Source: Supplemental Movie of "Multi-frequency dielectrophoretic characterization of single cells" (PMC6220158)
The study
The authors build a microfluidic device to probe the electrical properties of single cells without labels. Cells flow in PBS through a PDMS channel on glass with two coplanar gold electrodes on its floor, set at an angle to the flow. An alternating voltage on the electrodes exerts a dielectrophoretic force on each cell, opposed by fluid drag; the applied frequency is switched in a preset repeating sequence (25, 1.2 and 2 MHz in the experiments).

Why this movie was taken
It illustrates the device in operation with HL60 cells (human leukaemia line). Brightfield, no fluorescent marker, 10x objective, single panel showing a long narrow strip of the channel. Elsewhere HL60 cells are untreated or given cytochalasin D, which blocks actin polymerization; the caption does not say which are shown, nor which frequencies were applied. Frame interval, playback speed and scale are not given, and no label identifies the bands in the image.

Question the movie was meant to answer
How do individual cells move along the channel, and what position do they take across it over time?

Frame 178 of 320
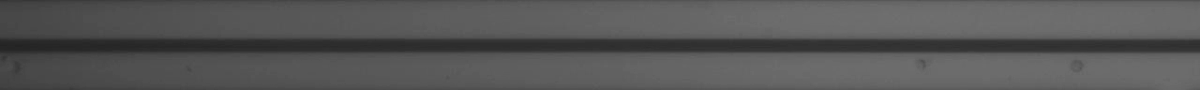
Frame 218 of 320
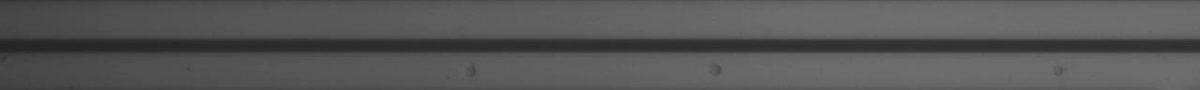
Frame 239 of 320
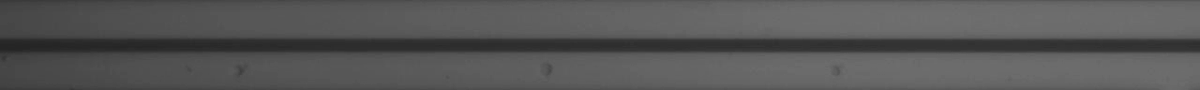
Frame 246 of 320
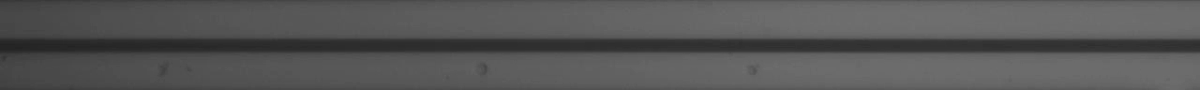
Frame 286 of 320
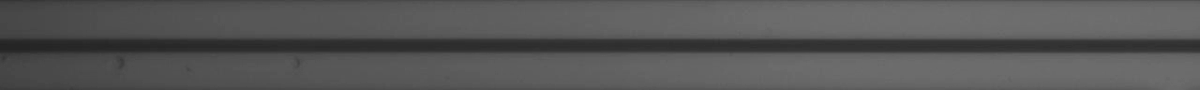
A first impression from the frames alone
Cells may change lateral rank between the two tracks, which size alone cannot explain. Seen: near frames 183-192 the fast leading cell sits slightly closer to the dark line than the large cell. Near frames 218-237 it sits slightly farther out. The later cell behind also runs slightly outside the large cell near frames 228-239, yet finishes level with it at frames 283-292. The large cell therefore swings least between tracks. Known: for otherwise identical cells, a size difference should push one cell the same way at every frequency. Inference: a rank reversal would mean the cells differ in the frequency dependence of their polarizability, for example in membrane capacitance per area or interior conductivity. The larger cell should also be pushed farther out, and more so if slow flow means it rides low in a stronger field, yet it is not outside the others. Its push per volume at the outer-track frequency may be unusually weak. Offsets are only about a tenth to a fifth of a diameter, and its first inward drift may have been unfinished.

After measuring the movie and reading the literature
Two cells swap sideways order, cause unproven
In one of the two cell pairs named, a pair of leukaemia cells really does swap sideways order when the electric field frequency changes, but the same cell's position also shifts by a comparable amount between cycles, so the movie cannot show that the two cells differ electrically.

The test that would decide the cause cannot be run here: several full cycles per cell, with frequencies marked, over the same stretch of channel. What follows is what one movie of six cells can show.

Cells settle where the field's push away from the electrodes balances the flow, and shift between an inner track (inferred 25 MHz) and an outer one (inferred 1.2, then 2 MHz). The first reader proposed that a large slow cell, C4, changes rank with its neighbours, implying different electrical properties.

One of the two named pairs swaps clearly. The fast cell C3 is 2.0 px nearer the gap than C4 at frames 187-196, then 1.9 px farther at 222-232 and 0.6 px farther at 246-256, with three estimators agreeing in sign and a paste-in control accurate to 0.1-0.2 px. The other pair, C4/C5, shows no secure swap, and C0/C1 keeps its order: 1 of 3 simultaneous pairs. Over all 15 pairs, mostly not simultaneous, order is loose: 10-12 reverse in sign, but only 1-3 by more than 0.9 px on both tracks. Large size does not predict a small swing, since C2 is a counter-example.

The reader's premise holds in a simple model: size alone did not reverse order in 6 of 6 parameter sets. The inference beyond it is untested. Both cells that could be compared with themselves one cycle later had moved, C4 by 0.85-1.8 px and C2 by 2.4 px. With C4's second visit, the inner-track difference from C3 falls from 2.0 to 0.8 px, though at the opposite end of the field. C3 is also misshapen.

Several measurements go against a purely non-electrical account. Unfinished drift predicts C4 at 17.2-17.4 px, while 17.84 was observed; C3 began that stage farther out and still overtook; settled inner position shows no linear dependence on x, in few points; C4's final drift was small; and the speed-ratio hint of changing height is weak. I therefore put incomplete approach plus other non-electrical effects at about 55% and a substantial electrical difference at about 35%.

The source paper already plots this kind of swap: in Fig. 3a two highlighted BA/F3 cells exchange rank between 25 and 1.2 MHz, one position being rejected as unsettled. It reports that ~63% of cells settle at all three frequencies and names channel-height variation as an error source. What remains new is one HL60 pair and its measured repeatability, which is of low interest.

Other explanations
1. True difference in frequency dependence between C3 and C4, about 35% as a substantial contributor. For: residual 0.83 px reversal in the same sign; points (a)-(d) above; in a single-shell model with the paper's Eq. 1 factor, size alone keeps larger cells farther out at all three frequencies in 6 of 6 parameter sets. Against: residual is no larger than same-cell shifts; one pair; one misshapen cell; with C4's second visit 0 of 15 pairs reverse by more than 0.9 px against the later outer window.

2. Size alone, under 5%: a check and C2 versus C4 are against it. A check assumes Eq. 1, so it does not cover height changes.

3. Tracking or display artefact, under 3%: three estimators and the paste-in control. Apparent diameter shrinks from right to left (C4 14.8 to 12.5 px), so size ranking is weak.

4. Polarization history, a few per cent and untested; reported for MCF-7 at 1-41 kHz (PMC6210972).

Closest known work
Nearest: PMC6220158 (source, opened), Fig. 3a. Same: rank swap between 25 and 1.2 MHz on the DEP spring, one point flagged unsettled. Differs: BA/F3 cells, no comment. Left as new: only that a similar swap occurs for one HL60 pair, with same-cell repeatability measured.
- PMC11674913 (opened, passages): CHO cells; height sets velocity and must be modelled with size. Same confounder, different electrodes.
- PMC11679556 (opened, passages): particle velocity is directly tied to height; cites the DEP spring method. No rank swap in the passages read.
- PMC6210972 (opened, passages): MCF-7 response depends on direction of frequency change; kHz, different readout.
- PMC5991112 (opened, passages): leukaemia cells reverse under swept frequency; crossover, not balance position.
- PMC7231031 (opened, passages): review of DEP against size variation.
The 2013 DEP spring paper was not found by search and not read.

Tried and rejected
- Estimator effect: six centre estimators; rejected.
- Bow of the gap: at most 0.4 px, corrected.
- Free exponential fit of C4's first approach: end point unconstrained, 9.2 ± 4.8; prediction from its second visit used instead, which came out only partly in favour of unfinished drift.
- Linear x-dependence: none detected, few points.
- Speed ratio as height gauge: weak, since it also drifts within a stage.
- Size alone in a shell model: does not reverse order.
- Duplicate frames: none; gaps of 3-4 frames avoided.

